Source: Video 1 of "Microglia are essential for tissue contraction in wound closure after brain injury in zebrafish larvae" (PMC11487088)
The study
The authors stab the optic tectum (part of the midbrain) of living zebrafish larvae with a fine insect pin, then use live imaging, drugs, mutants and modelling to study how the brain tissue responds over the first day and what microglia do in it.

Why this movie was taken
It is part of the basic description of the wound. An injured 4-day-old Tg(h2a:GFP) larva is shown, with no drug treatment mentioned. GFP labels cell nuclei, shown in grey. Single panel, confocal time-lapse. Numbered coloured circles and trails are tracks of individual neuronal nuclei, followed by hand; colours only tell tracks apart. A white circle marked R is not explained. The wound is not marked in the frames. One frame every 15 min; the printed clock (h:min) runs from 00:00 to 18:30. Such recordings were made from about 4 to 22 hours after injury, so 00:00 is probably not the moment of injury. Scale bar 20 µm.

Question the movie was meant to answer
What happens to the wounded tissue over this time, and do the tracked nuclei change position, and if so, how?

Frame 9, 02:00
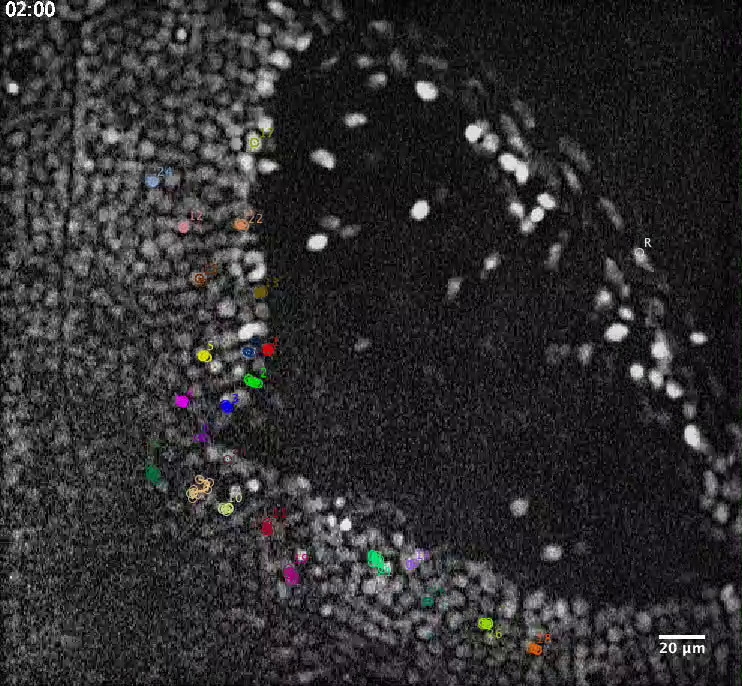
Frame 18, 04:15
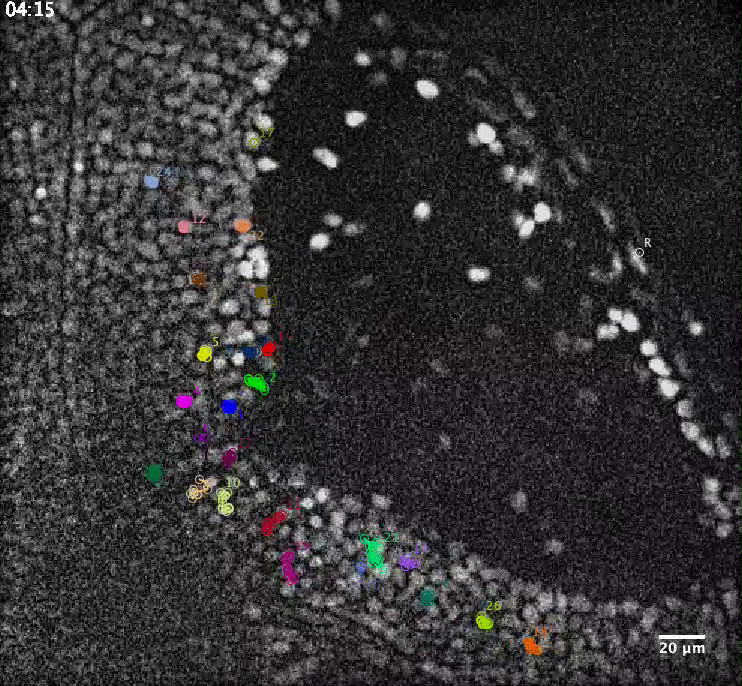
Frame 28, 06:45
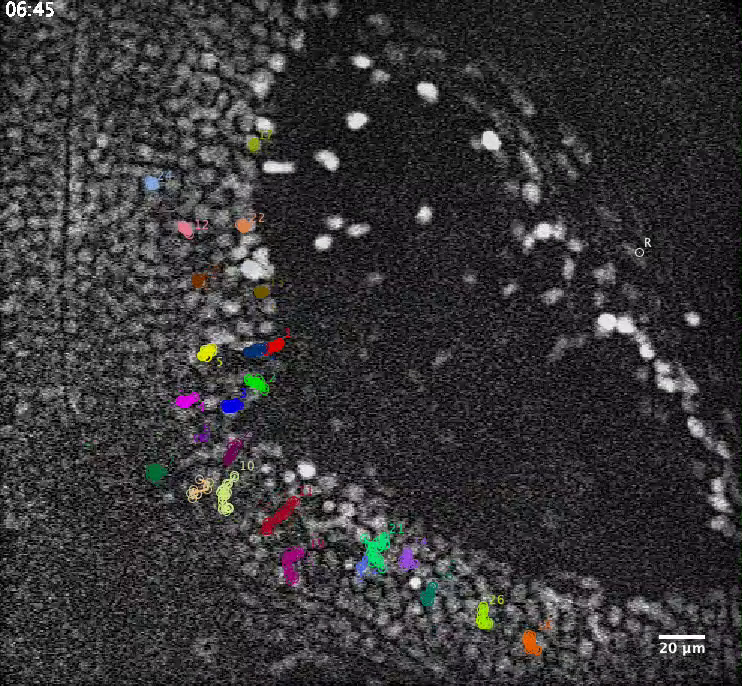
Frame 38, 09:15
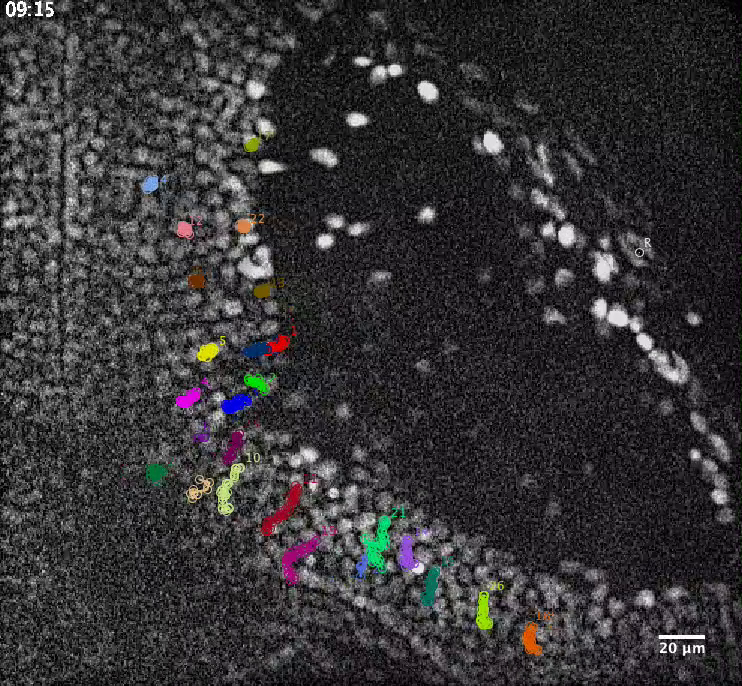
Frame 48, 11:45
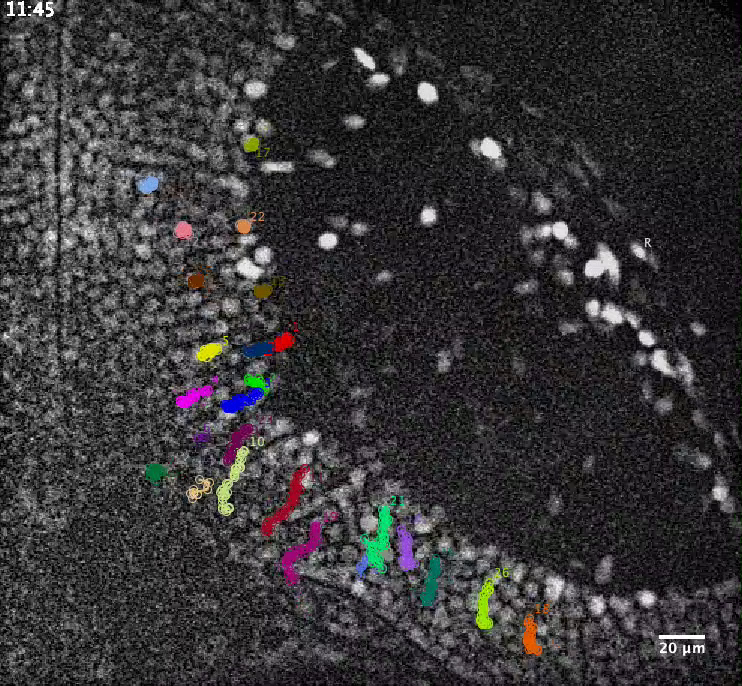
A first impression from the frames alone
Sharp velocity step at the junction: close neighbours part while one side flows about 30 µm. Nucleus 8 and the nuclei medial to it stay in place or wander through the whole movie. Nucleus 10 starts only about 10-15 µm from 8, moves about 30 µm toward the neuropil, and ends roughly twice as far from it. It finishes close behind nuclei of the midline-side arm that moved much less. Tissue therefore seems to stretch or slip behind 10 and compact in front of it. A smoothly deforming sheet would give a graded change here, so there may be a shear zone, a tear, neighbour exchange, or a mechanical anchor at the corner. The notes treat 8 as uninformative, but its failure to follow is itself unexplained. Inference: the moving neurons may detach from a fixed deep or ventricular anchor.

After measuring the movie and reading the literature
Apparent tissue slip is an ended tracking mark
In this one movie the nucleus that seemed to stay behind was followed only until about 1 h 45 min and its drawn trail simply stayed on screen, while the tissue above and beside it moves with the healing tissue; the dim tissue directly behind it could not be measured.

One limit comes first: directly behind nucleus 8 the tissue is too dim and too covered by the trail to measure. There 0 of 8 windows passed the shuffled-frame test, so I claim nothing about it.

When the wounded tectum closes, neurons of the caudal arm travel toward the neuropil. The first reader saw nucleus 8 stay at the corner while nearby nucleus 10 moved about 30 um, and inferred a shear zone, tear or anchor. The movement of 10 and 11 is real, about 33 and 36 um. The stillness of 8 is not a measurement. Its label is absent from all 8 enlarged frames 9-16, its trail stops growing at frame 8, and the trail is unchanged from frame 12 to 75. Nucleus 10 begins to flow about frames 10-12. The two were never tracked together during the flow. Trails of 6 and 7 also stop growing, with labels still drawn.

I then measured the unmarked nuclei. Above 8, all 8 of 8 windows lying wholly on its side of the supposed step move toward the neuropil at 0.94-1.73 um/h. Level with 8's upper trail and 7, 5 of 8 windows pass and 4 of those move at 1.19-2.23; one, beside the trail, reads 0.40. Around 10 and 11, 11 of 15 pass, at 1.94-2.73. Rostral controls, 9 of 9, show no movement in this direction. An artificial sharp step put through the same code reads 0.25 or less at all passing medial windows. Where it can be measured, the medial side therefore follows, more slowly.

Several results are weak or contrary. Kymograph slopes exceeded their control in only 3 of 11 corner/medial lines. Three linked nuclei near 8 gave about 0.1 um/h and a fourth 0.12, although four around 6 gave 0.99. In an earlier version only 4 of 8 medial windows were clear. I therefore hold the overlay explanation of the 8-versus-10 contrast at 0.93, and the absence of any sharp step at the corner at only 0.75.

Why track 8 stopped, and whether anything anchors the tissue, is untested. The counts refer to one movie and one plane; V2 and V4 carry no nuclear tracks. The source paper already reports parallel movement of neighbours without overtaking (Fig 1J) and larger caudal than rostral displacement (Fig 1I). The nearest other paper I opened, PMC8128074, concerns glial recruitment. Nothing new remains: a display artefact over a described deformation.

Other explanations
(1) Shear zone, tear or anchor between 8 and 10. Against: 12 of 13 passing windows medial of x=212 at y 440-482 move at 0.9 um/h or more. For: a check near 8 (n=3) reads 0.1, one window reads 0.40. It would have to lie only in the unmeasured tissue at y 494 or more. About 0.07.
(2) Steep but continuous slowing in the tissue directly behind 8. For: dim and unmeasured; kymograph below 7 0.4, not above control. About 0.15.
(3) 8 is out of plane, dying or non-neuronal. It hops in frames 2-8 while the wound corner rearranges. Cannot be tested in one plane; it would explain why tracking stopped, not a slip.
(4) Drift. Rostral controls are -0.54 to 0.00 along the flow, 9 of 9; this cannot make 1-2 um/h toward the neuropil. Far-medial points near (100,420) and (80,480) read about 0.8 um/h in a check, so movement fades gradually there or tracking is poor.

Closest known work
PMC11487088 (opened; source): same tissue and movie; collective movement without overtaking and regional difference in displacement; reports no slip. PMC8128074 (opened, passages): NG2-glia in adult mouse stab wounds over weeks; checks that migration is active rather than displacement by tissue contraction; no strain or slip map. PMC11588848 (not opened; correction notice, citations). PMC4309897 (not opened; epithelial gap closure). Searches 22, 23, 25 returned no shear zone in healing brain. Nothing new remains beyond the note that a trail outlives its track.

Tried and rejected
Single-nucleus linking: too few tracks at the corner, and those near 8 speak against my reading. Short-lag correlation: noisy in frames 1-12. Kymograph slope: only 3 of 11 corner/medial lines exceed the shuffled control, so used as support only. Single-shuffle correlation: replaced by 12-draw null and windows kept medial of the step. Automatic detection of label 8: contaminated; last label read by eye. V2, V4: no nuclear tracks. Depth of 8: single plane only.

